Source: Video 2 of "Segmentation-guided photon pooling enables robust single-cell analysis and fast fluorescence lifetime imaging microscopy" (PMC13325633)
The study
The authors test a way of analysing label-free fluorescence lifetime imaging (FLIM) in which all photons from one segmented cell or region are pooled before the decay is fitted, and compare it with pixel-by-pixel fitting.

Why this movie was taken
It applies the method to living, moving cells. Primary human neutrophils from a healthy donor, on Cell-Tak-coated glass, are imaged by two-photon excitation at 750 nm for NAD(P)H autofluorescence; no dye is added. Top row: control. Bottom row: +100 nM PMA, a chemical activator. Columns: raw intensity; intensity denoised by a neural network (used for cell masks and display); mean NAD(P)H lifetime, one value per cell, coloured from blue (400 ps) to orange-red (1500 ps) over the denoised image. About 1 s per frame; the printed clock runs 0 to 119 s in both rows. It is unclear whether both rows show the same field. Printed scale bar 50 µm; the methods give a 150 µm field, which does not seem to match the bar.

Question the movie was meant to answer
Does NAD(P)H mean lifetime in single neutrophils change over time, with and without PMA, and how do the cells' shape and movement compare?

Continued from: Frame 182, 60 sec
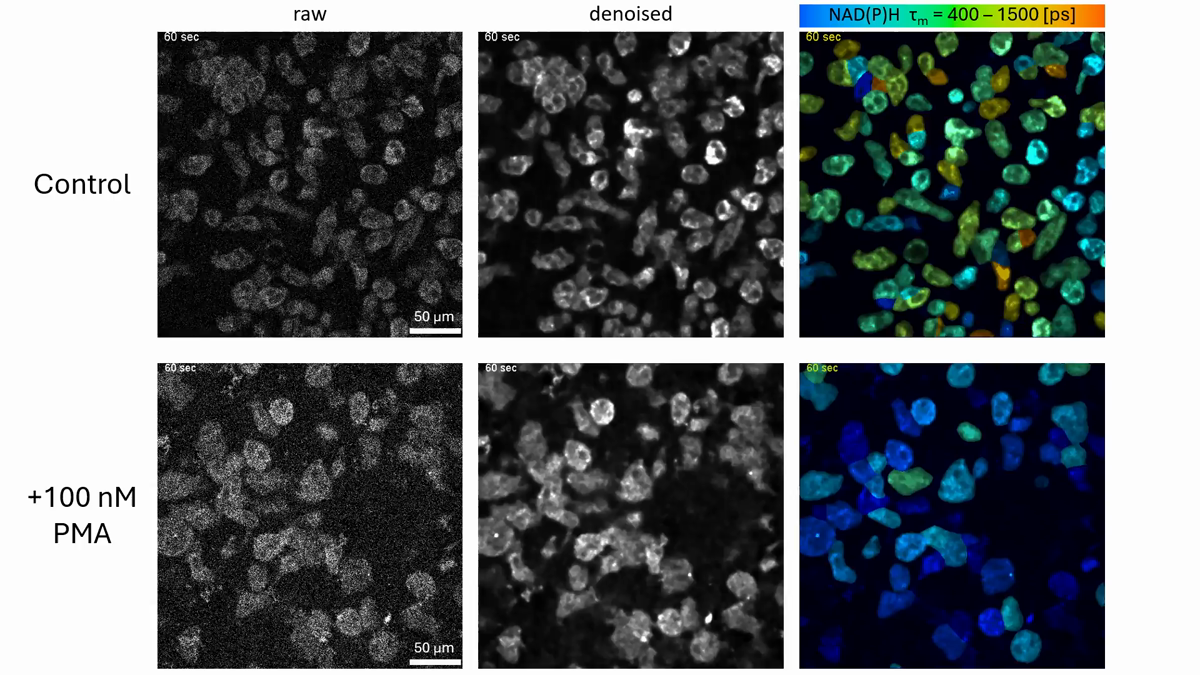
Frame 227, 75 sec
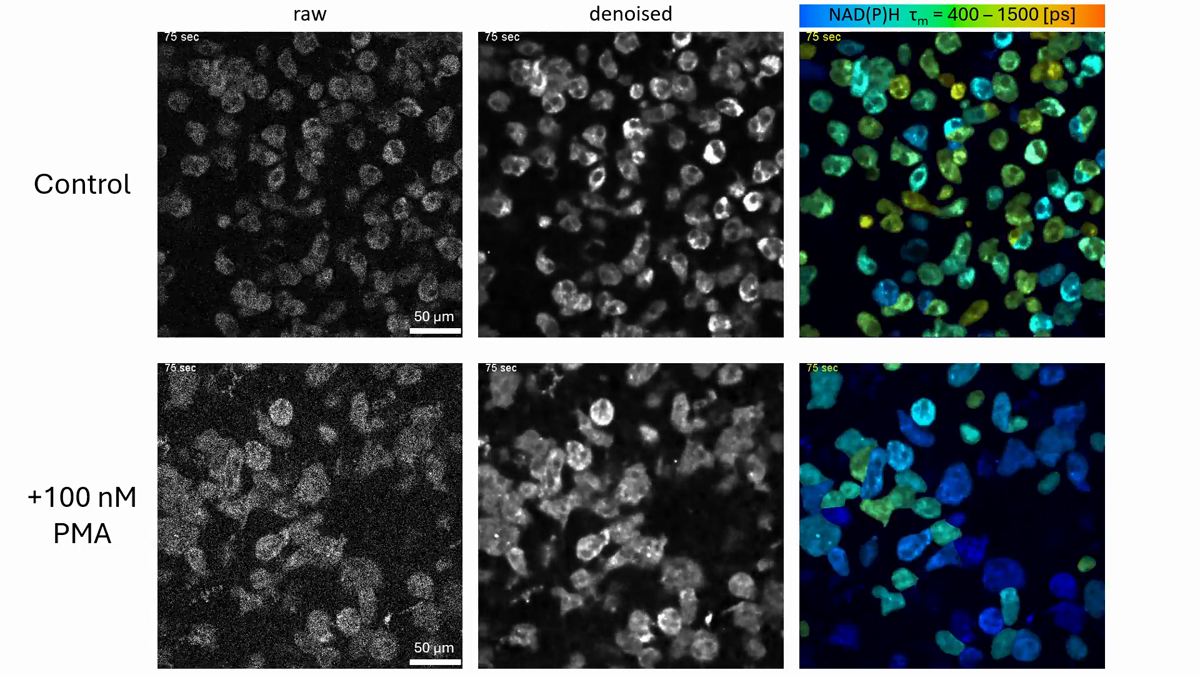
PMA-treated neutrophils crowd and spread beside the cell-free area. Cells there become broader and more angular with blurred borders between 60 and 75 s, consistent with spreading and mutual adhesion, while the round upper cell barely changes. One cell in the central group resolves into a distinct oval, and elongated outlines become somewhat commoner. Net movement is modest, about 1.4 µm in 14 s for cells that can be followed, which is slower than at the start of the movie. Contact between neighbours and firmer adhesion probably both hold them.

The control row repeats its first 15 s. Its cells again draw in their long bodies, including the one beside the ring-like cell, which thickens into a short taper and then a compact profile. Myosin contraction at the rear outpacing new actin protrusion would explain this, with some cells tipping out of focus, but it is the shortening already recorded at 0–15 s and not a second episode.

A few PMA cells in the crowded group read intermediate by 75 s, but the population median stays near 430–440 ps. A small, dim PMA fragment reads long in several frames, so dimness does not always bias lifetimes short.

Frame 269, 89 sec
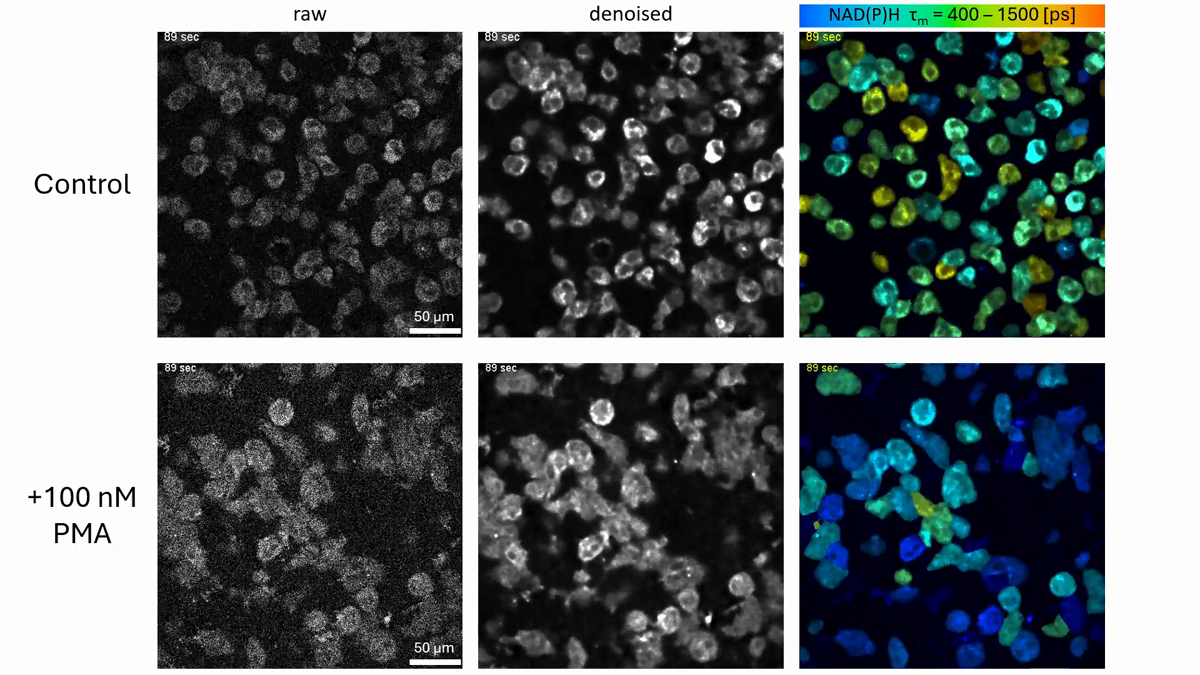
PMA-treated neutrophils continue to elongate and contract side by side, so cells within the crowded group still control shape individually. Beneath the round upper cell, a short wedge lengthens by about 79 s and remains a slanted spindle at 89 s with a thin tail pointing back toward that cell, consistent with actin protrusion at one end while the rear stays attached. Nearby, an oval cell becomes rounder, probably by cortical contraction. The blurred cells beside the cell-free area merge their outlines further, and the round upper cell and the cell-free area change little. The followed cells now make only about 1 µm of net progress in 14 s, near 4 µm per minute and less than half the pace at the start.

The control row repeats its earlier frames from about 15 to 29 s, including the missing scan strip at 78 s. Its compact cells, the fading body above the ring and the fixed ring are the same cells at the same moments, so they add no independent control evidence.

PMA lifetimes stay low and flat, with a median near 440 ps; single cells flicker with their masks, and no metabolic trend is resolved here.

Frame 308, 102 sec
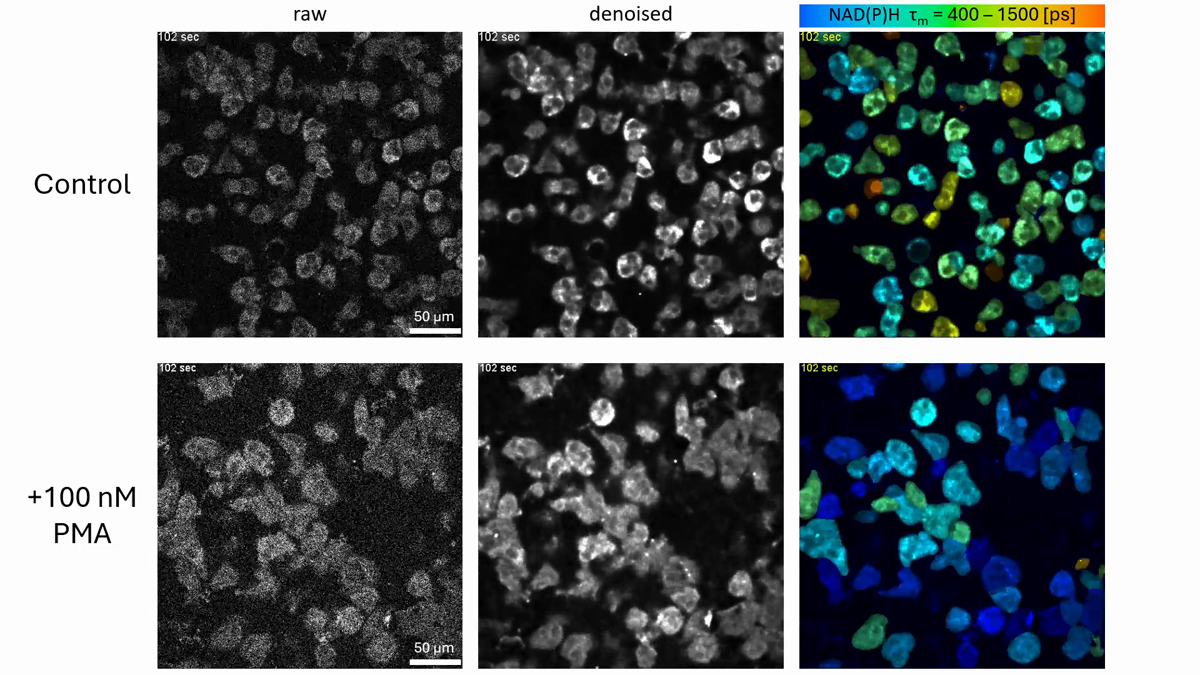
PMA-treated neutrophils go on extending and retracting as individuals, with local contraction in one cell and renewed polarity in the next. The slanted spindle beneath the round upper cell keeps its length until about 97 s, stretching its tail to a thread, then becomes shorter and broader by 102 s with the thread still attached. This looks like a rear that is slow to release from the glass. Near the upper edge, an oblong cell narrows and becomes four-cornered with concave sides, probably as its cortex contracts between adhesion points. To the right of the round cell, an oval cell begins to taper. A bright cell in the lower central group becomes lobed, consistent with uneven actin protrusion.

The control row is still repeating, now its frames from about 29 to 42 s. The tapered cell that appears beside the ring around 99 s is the one already seen to grow there at about 39–43 s.

The round PMA cell flickers between about 440 and 770 ps within seconds without changing shape, a direct measure of the single-cell noise. The PMA median stays near 450 ps, with no clear trend over this interval.

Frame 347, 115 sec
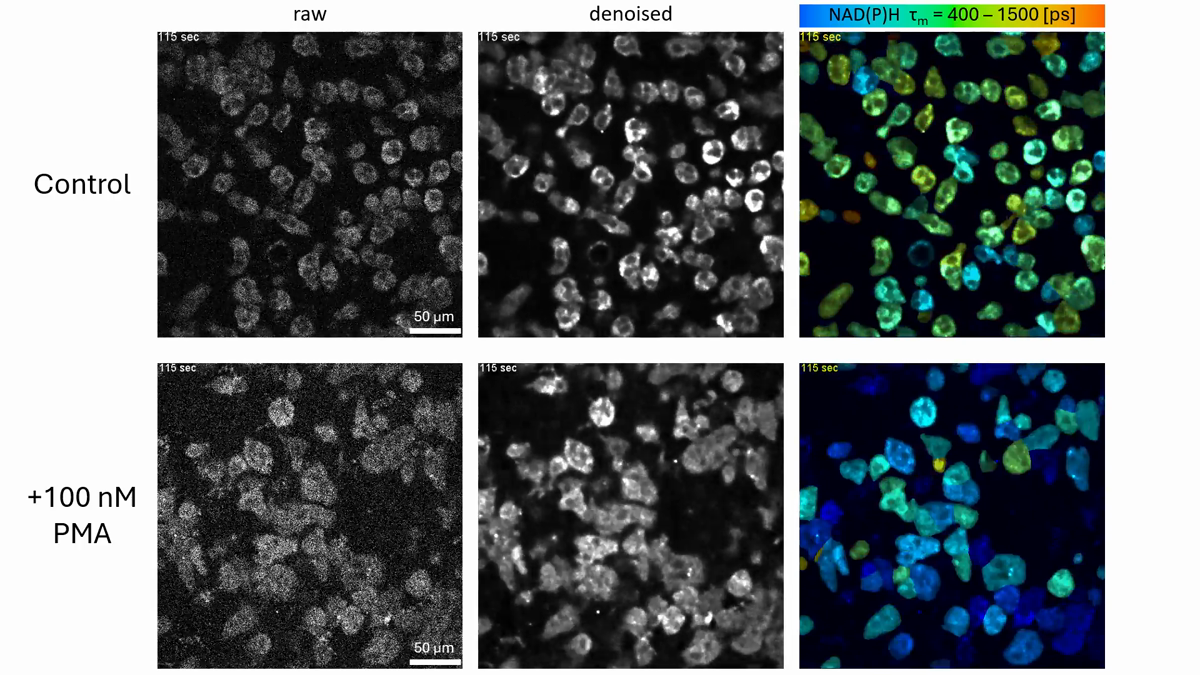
PMA cells mostly reshape in place. Beside the cell-free area, part of the blurred, crowded group resolves by about 106–110 s into a long, slanted body. This is probably cells aligning or pulling apart, since the mask later divides it. The cell beneath the round upper one goes on shortening to a compact wedge, completing its retraction, while the oval cell to the round cell's right finishes sharpening into a taper and broadens at its base. In the central group, borders between touching cells become clearer. Such independent reshaping within a crowd suggests that neighbours adhere without losing separate control of their cortex.

The control cell above and to one side of the ring bends into a hook and swings to a new axis, but this is the turn already recorded at 48–53 s, replayed with the rest of the row. It is one steering event.

Single-cell lifetimes still flicker. The PMA median is near 470 ps, slightly above its lowest values but still about half the control level, and no turning or retracting PMA cell shows a consistent lifetime change that this measurement can resolve.

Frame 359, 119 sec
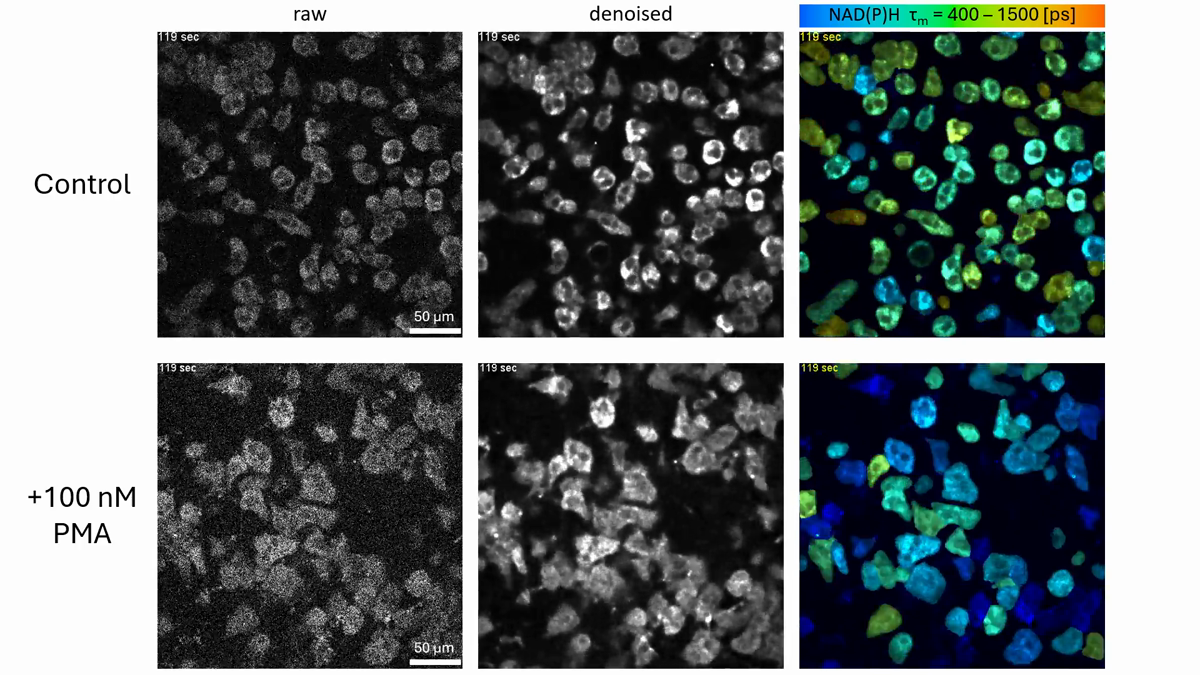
PMA-treated neutrophils are still contracting and separating individually in the final seconds. Beside the cell-free area, the long body seen at 115 s now reads as two overlapping cells, a broad one and a slanted one, supporting neighbours sliding or pulling apart rather than one cell stretching. In the central group, a narrow cleft sharpens between two straight-sided cells, probably as cortical tension straightens their borders. The control row is completing its replay, so its wedge-shaped and hooked cells are those of 55–59 s.

A PMA fragment reads very long at 117 s and loses that value by 118 s, as its mask changes. More broadly, PMA cells lengthen a little: the median is now near 520 ps, and most cells followed over the last 16 s have risen. This is a small, late recovery beside the earlier fall, and could be biology or a focus change. In other work on human neutrophils, lifetime drops immediately after PMA and then climbs over the following hour, perhaps as NAD(P)H binds NADPH oxidase (PMC12367685).

PMA cells still end far shorter-lived than controls, after starting level with them. This fits more free NAD(P)H, although binding was not measured separately.

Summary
Neutrophils crawl by protruding actin at the front and contracting myosin at the rear, running largely on glycolysis, and NAD(P)H mean lifetime reflects its free-to-bound balance.

Control cells begin with many elongated bodies (about 40%, falling to a quarter by 15 s), then remain compact or tapered and steer; one turns beside the fixed ring-like cell at about 48–53 s. The control row is only 60 s long: from 60 s it repeats frame for frame, so its turn at 108–115 s is the same turn.

PMA-treated cells do not replay. They start level with controls in lifetime, spread over about 25 s, and fall from about 900 ps to near the 400 ps bottom of the display by 41–43 s. After an unrecorded gap at 60 s, the same field shows crowded cells beside a cell-free area, still reshaping but moving slowly, with lifetime recovering slightly to about 520 ps at the end.

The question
Yes for populations, not reliably for single cells. Controls stay near 900 ps with no trend over their 60 s. The PMA median falls by about half: roughly 930, 840, 770, 595, 495 and 410 ps at 0–3, 8–11, 15–17, 23–25, 30–32 and 41–43 s. Over the first 16 s, 33 of 38 followed PMA cells fell, against 25 of 51 controls. Bright cells fall too, and background rose by a similar proportion in controls without shifting them, so background or dimness alone is an unlikely cause. One cell can swing by 300 ps within seconds at constant shape, which is noise. The direction matches human neutrophils given 100 nM PMA, where mean lifetime fell and the free fraction rose in all eight donors (PMC12367685). Murine cells instead showed a longer bound lifetime and no ratio change (PMC2809359). PMA also depletes NADPH within 10 minutes (PMC8964420), so a changed NADH-to-NADPH mixture could contribute. One field per condition, no pre-PMA baseline and no vehicle control are shown.

Cells measure about 11–12 µm across if the field is 150 µm, so the printed bar is probably about twofold wrong. On that scale, followed controls make net progress of about 5–9 µm per minute; PMA cells go from about 9–11 at first to 4–5 by 75–104 s. These speeds make 1 s spacing plausible within each recording; only the PMA jump at 60 s breaks it.

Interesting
1. Spreading seems to run ahead of the lifetime fall. Isolated PMA cells grow from about 100 to 150 µm² by 12–17 s, while controls do not, and one round cell more than doubles by 25 s although its lifetime stays near 900 ps until about 18 s. Fast flattening after PMA is known (PMC10418979). Protein kinase C could drive adhesion first and metabolism second, or focus could exaggerate the spreading. I am fairly sure of the spreading, less of the order. Volumetric imaging with a membrane dye, with integrin or NADPH oxidase blockade, would test it.

2. PMA cells lie in touching groups beside a cell-free area from 60 s and move less. This could be adhesion between activated neutrophils, or detachment of cells from the bare area. My confidence is low, because the transition was not recorded. Continuous wide-field tracking with β2-integrin blocking antibodies and vehicle controls would separate these.

3. A beaded thread and a branched bright fragment lie among PMA cells, faint by about 5–11 s and distinct by 15–20 s. They could be retraction fibres, shed membrane or debris; extracellular traps are unlikely this early, since their release began 30–60 minutes after PMA in other work (PMC12367685). I am sure they are present, but not of their identity. Membrane and cell-impermeant DNA dyes, with emission spectra, would distinguish them.

